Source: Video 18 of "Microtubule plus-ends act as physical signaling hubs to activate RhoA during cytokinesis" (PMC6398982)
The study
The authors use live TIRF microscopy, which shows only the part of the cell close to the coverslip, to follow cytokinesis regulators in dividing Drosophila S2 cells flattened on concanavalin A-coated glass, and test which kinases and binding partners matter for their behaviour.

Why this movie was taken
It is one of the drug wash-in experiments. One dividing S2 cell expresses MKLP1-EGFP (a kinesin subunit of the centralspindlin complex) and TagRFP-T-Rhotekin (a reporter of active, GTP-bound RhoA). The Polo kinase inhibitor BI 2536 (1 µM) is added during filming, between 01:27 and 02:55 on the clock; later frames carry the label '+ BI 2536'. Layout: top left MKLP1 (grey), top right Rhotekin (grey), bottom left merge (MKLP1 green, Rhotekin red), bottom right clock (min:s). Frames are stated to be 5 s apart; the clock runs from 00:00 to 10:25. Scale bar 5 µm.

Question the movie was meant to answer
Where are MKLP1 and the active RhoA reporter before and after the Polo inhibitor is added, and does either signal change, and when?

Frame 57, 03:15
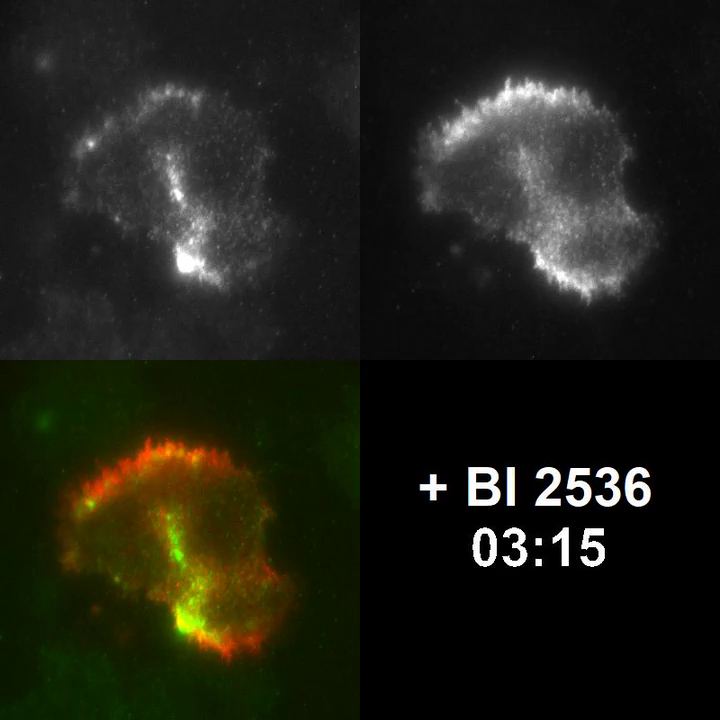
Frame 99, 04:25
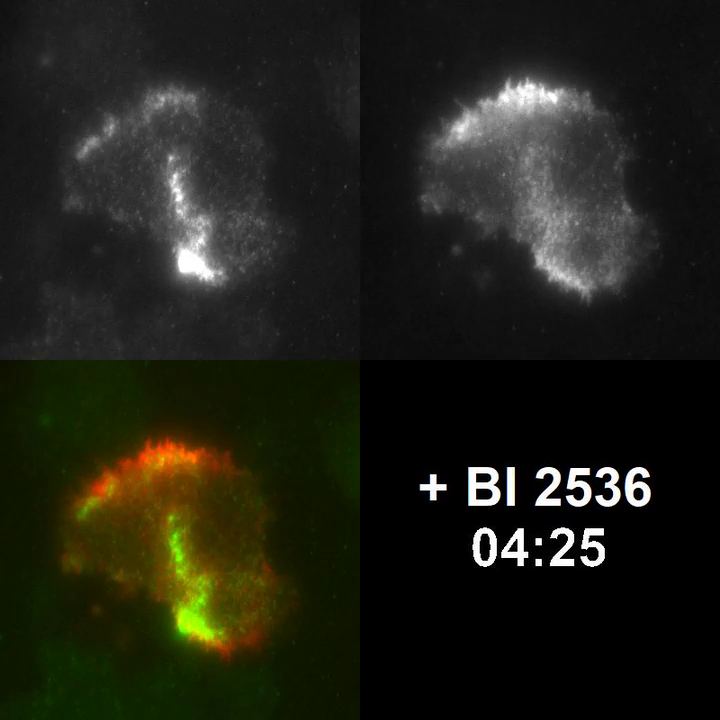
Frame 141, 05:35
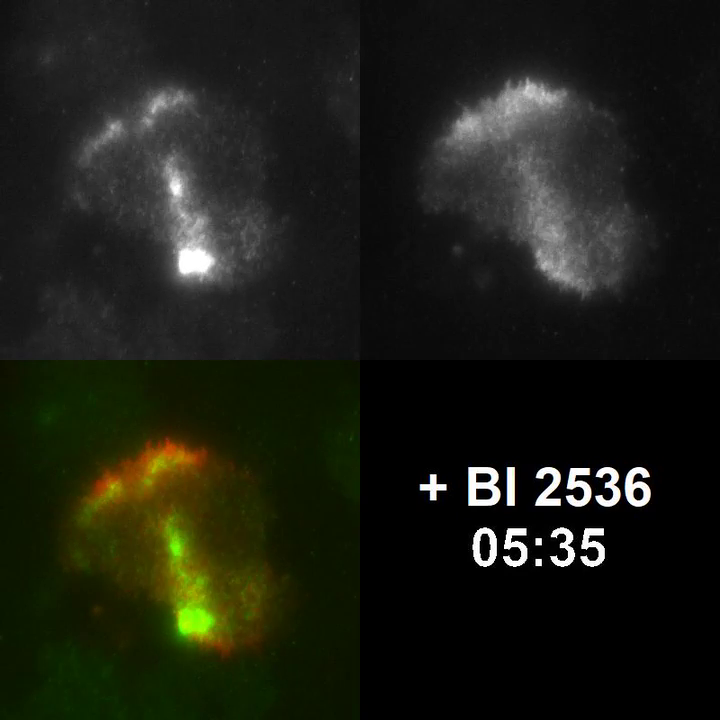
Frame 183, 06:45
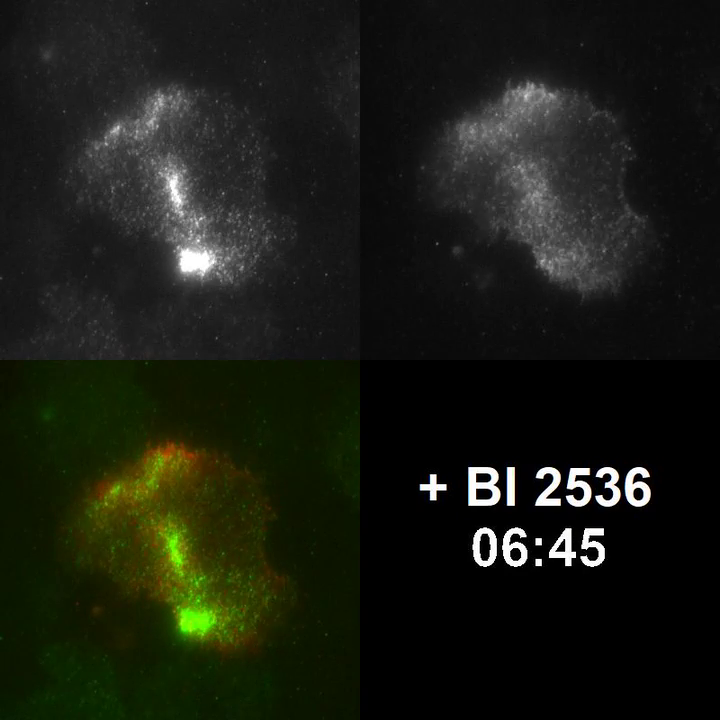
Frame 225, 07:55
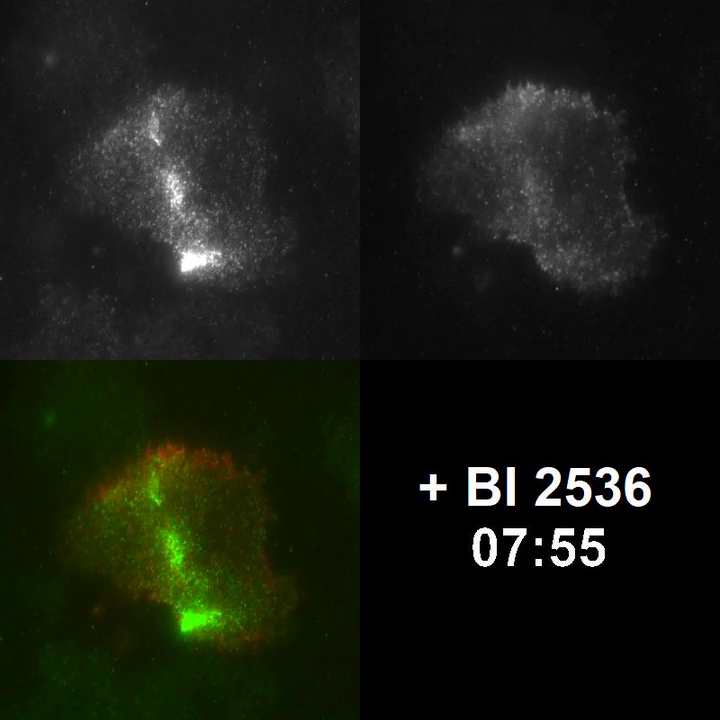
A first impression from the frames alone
Active RhoA leaves the far rim with MKLP1 and forms an inner oblique band under Polo inhibition. Seen: Rhotekin follows the spiky rim at 02:55-04:10. By about 05:25-06:55 much of the shoulder signal forms an oblique band inside the rim, along roughly the same path as the MKLP1 short bands. At about 05:55-06:25 its inner side approaches the top of the equatorial tract, narrowing the Rhotekin-poor gap between them. Both fade as the MKLP1 bands disperse after about 07:05. The notes describe the MKLP1 movement but not a matching Rhotekin movement. Inference: if the signals move together, local coupling between centralspindlin and RhoA survives the drug and can establish RhoA activity on new cortex, so inhibition lowers the output rather than disconnecting it. Cortical flow carrying both, or membrane retracting from the rim, could also do this.

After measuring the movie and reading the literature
Fading RhoA signal lingers inside the cell edge
In one dividing fly cell given a Polo inhibitor, the active-RhoA reporter faded faster at the outer rim than just inside it on one part of the far edge, so its brightest line shifted inward by about 1.4 micrometres while the edge itself drew in by about 0.4 micrometres; the cause is untested.

After anaphase, centralspindlin gathers on microtubule tips near the cell edge and active RhoA appears there. The movie asks what survives when Polo is inhibited. The first reader saw the RhoA reporter leave the far rim together with MKLP1 and read this as coupling that survives the drug. The tests that would name a cause (membrane, actin and Ect2 markers in the same cell) cannot be run here.

The shift is real but local: one cell, clear on 3 of 14 rays at 6:25. On the upper shoulder the Rhotekin maximum moved 19 px (1.4 µm) inward between 4:55 and 6:15 while the edge moved 6 px (0.4 µm). Correlation between the channels rose from 0.56 at 3:35 to 0.85 at 6:55, then fell to 0.40. At mid-shoulder the motion is edge retraction; at the crown Rhotekin stayed while MKLP1 moved (all). By 7:35 two further rays show the shift.

It looks more like uneven loss than building. In raw units the inner position stayed at 97-112 until 6:15 while the outer fell from 163 to 41. Bleaching is uncorrected; relative to fading cytosol the inner zone gains about 1.7-fold. New RhoA activity on new cortex is therefore not shown, nor excluded.

Evidence on coupling is mixed. By eye, Rhotekin does not condense onto the MKLP1 bar at 7:55-8:40, yet on one ray its flat maximum still lies near MKLP1 at 8:55. The brightest MKLP1 blob loses Rhotekin in raw units but not relative to cytosol until 7:35. A blurred frame at 5:35 and a focus step by 6:15 fall inside the shift, although neighbouring rays do not show it at 6:25.

No other movie can test repetition. Video 17 has the reporter and the inhibitor but ends too soon, and one patch there keeps its signal while the rim halves. MKLP1 gathers inward under the inhibitor in Video 13. In drug-free Video 8 Rhotekin declines comparably, so the overall loss cannot be credited to the drug from these movies.

The paper reports Rhotekin loss and MKLP1 persistence, inward-moving MKLP1 satellites and RhoA near astral-brush tips, and slow midzone RhoA loss under Aurora B inhibition. What remains new is a brief inner Rhotekin maximum on one rim segment. My reading, inferred, is uneven decay plus edge retraction over a known MKLP1 movement. Brief protection near MKLP1 remains possible. Low interest.

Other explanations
1. Residual MKLP1-Ect2-RhoA coupling that survives the drug (about 14%). For: r = 0.85, MKLP1 leading, 1.7x relative gain; blob Rhotekin stays 3.0-4.7x cytosol until 7:35 (computed), so it is not lost faster than the cell-wide fade; a right-hand patch in Video 17 keeps its Rhotekin (67 to 57) while the rim halves (MKLP1 not imaged). Against: no meaningful raw rise; by eye Rhotekin does not condense onto the MKLP1 bar at 7:55-8:40; the crown decouples; by the paper's account Ect2 leaves tips in Video 19 (n = 4).

2. Cortical or membrane flow carrying both (about 16%). For: edge retraction; the paper says contractility moves midzone satellites inward. Against as sole cause: the two peaks move at different times, and at the crown only MKLP1 moves. Not separable without markers.

3. Focus or TIRF-contact change as main cause (about 10%). For: blurred frame at 5:35 and focus step at 5:50-6:15. Against: neighbouring rays show no shift at 6:25.

4. Bleed-through or display scaling as main cause (about 2%): limited by the blob test.

Separate and open: whether the overall loss is due to Polo inhibition. In 1 drug-free cell (Video 8) the Rhotekin rim falls from about 200 to 80 and cytosol from 67 to 22.

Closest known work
Nearest, opened: PMC6398982 (source). Same: same cell, Rhotekin loss near tips, MKLP1 persistence, inward-moving MKLP1 satellites. Left as new: only the local, transient inner Rhotekin maximum on one rim segment.
PMC2680336 (passages opened): anaphase Plk1 inhibition in human cells blocks cortical RhoA recruitment and furrowing; the passages read concern induction, not redistribution of existing RhoA.
PMC2680334 (passages opened): Plk1 phosphorylation of HsCyk-4 recruits Ect2; equatorial RhoA is perturbed when blocked; no wash-in dynamics in the passages read.
PMC5177604 (abstract only): membrane rather than midzone ECT2 is essential.
PMC4552957 (abstract only): CYK-4 membrane localisation promotes RhoA activation.

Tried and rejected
Whole-shoulder co-movement: rejected by edge-referenced rays. Bleed-through as main cause: limited by the blob. Raw build-up of inner Rhotekin: at most about 15%. My earlier use of the blob as evidence against coupling is withdrawn: relative to cytosol its Rhotekin is kept until 7:35. My earlier use of Video 17 as a failed repeat is withdrawn: it ends too early; in it the top-left edge moves 19 to 31 px and the Rhotekin peak 50 to 54-57 px, and inner and rim signals fall alike. Drug-free Video 8: no systematic inward shift of the Rhotekin peak, but one left ray jumps from 48 to 79 px at frames 190-217, the marker is Polo, and the upper-left ray runs partly along the equatorial tract. Video 16 was viewed, not measured. Video 19 was viewed only as whole frames; Ect2 on the band could not be tested.

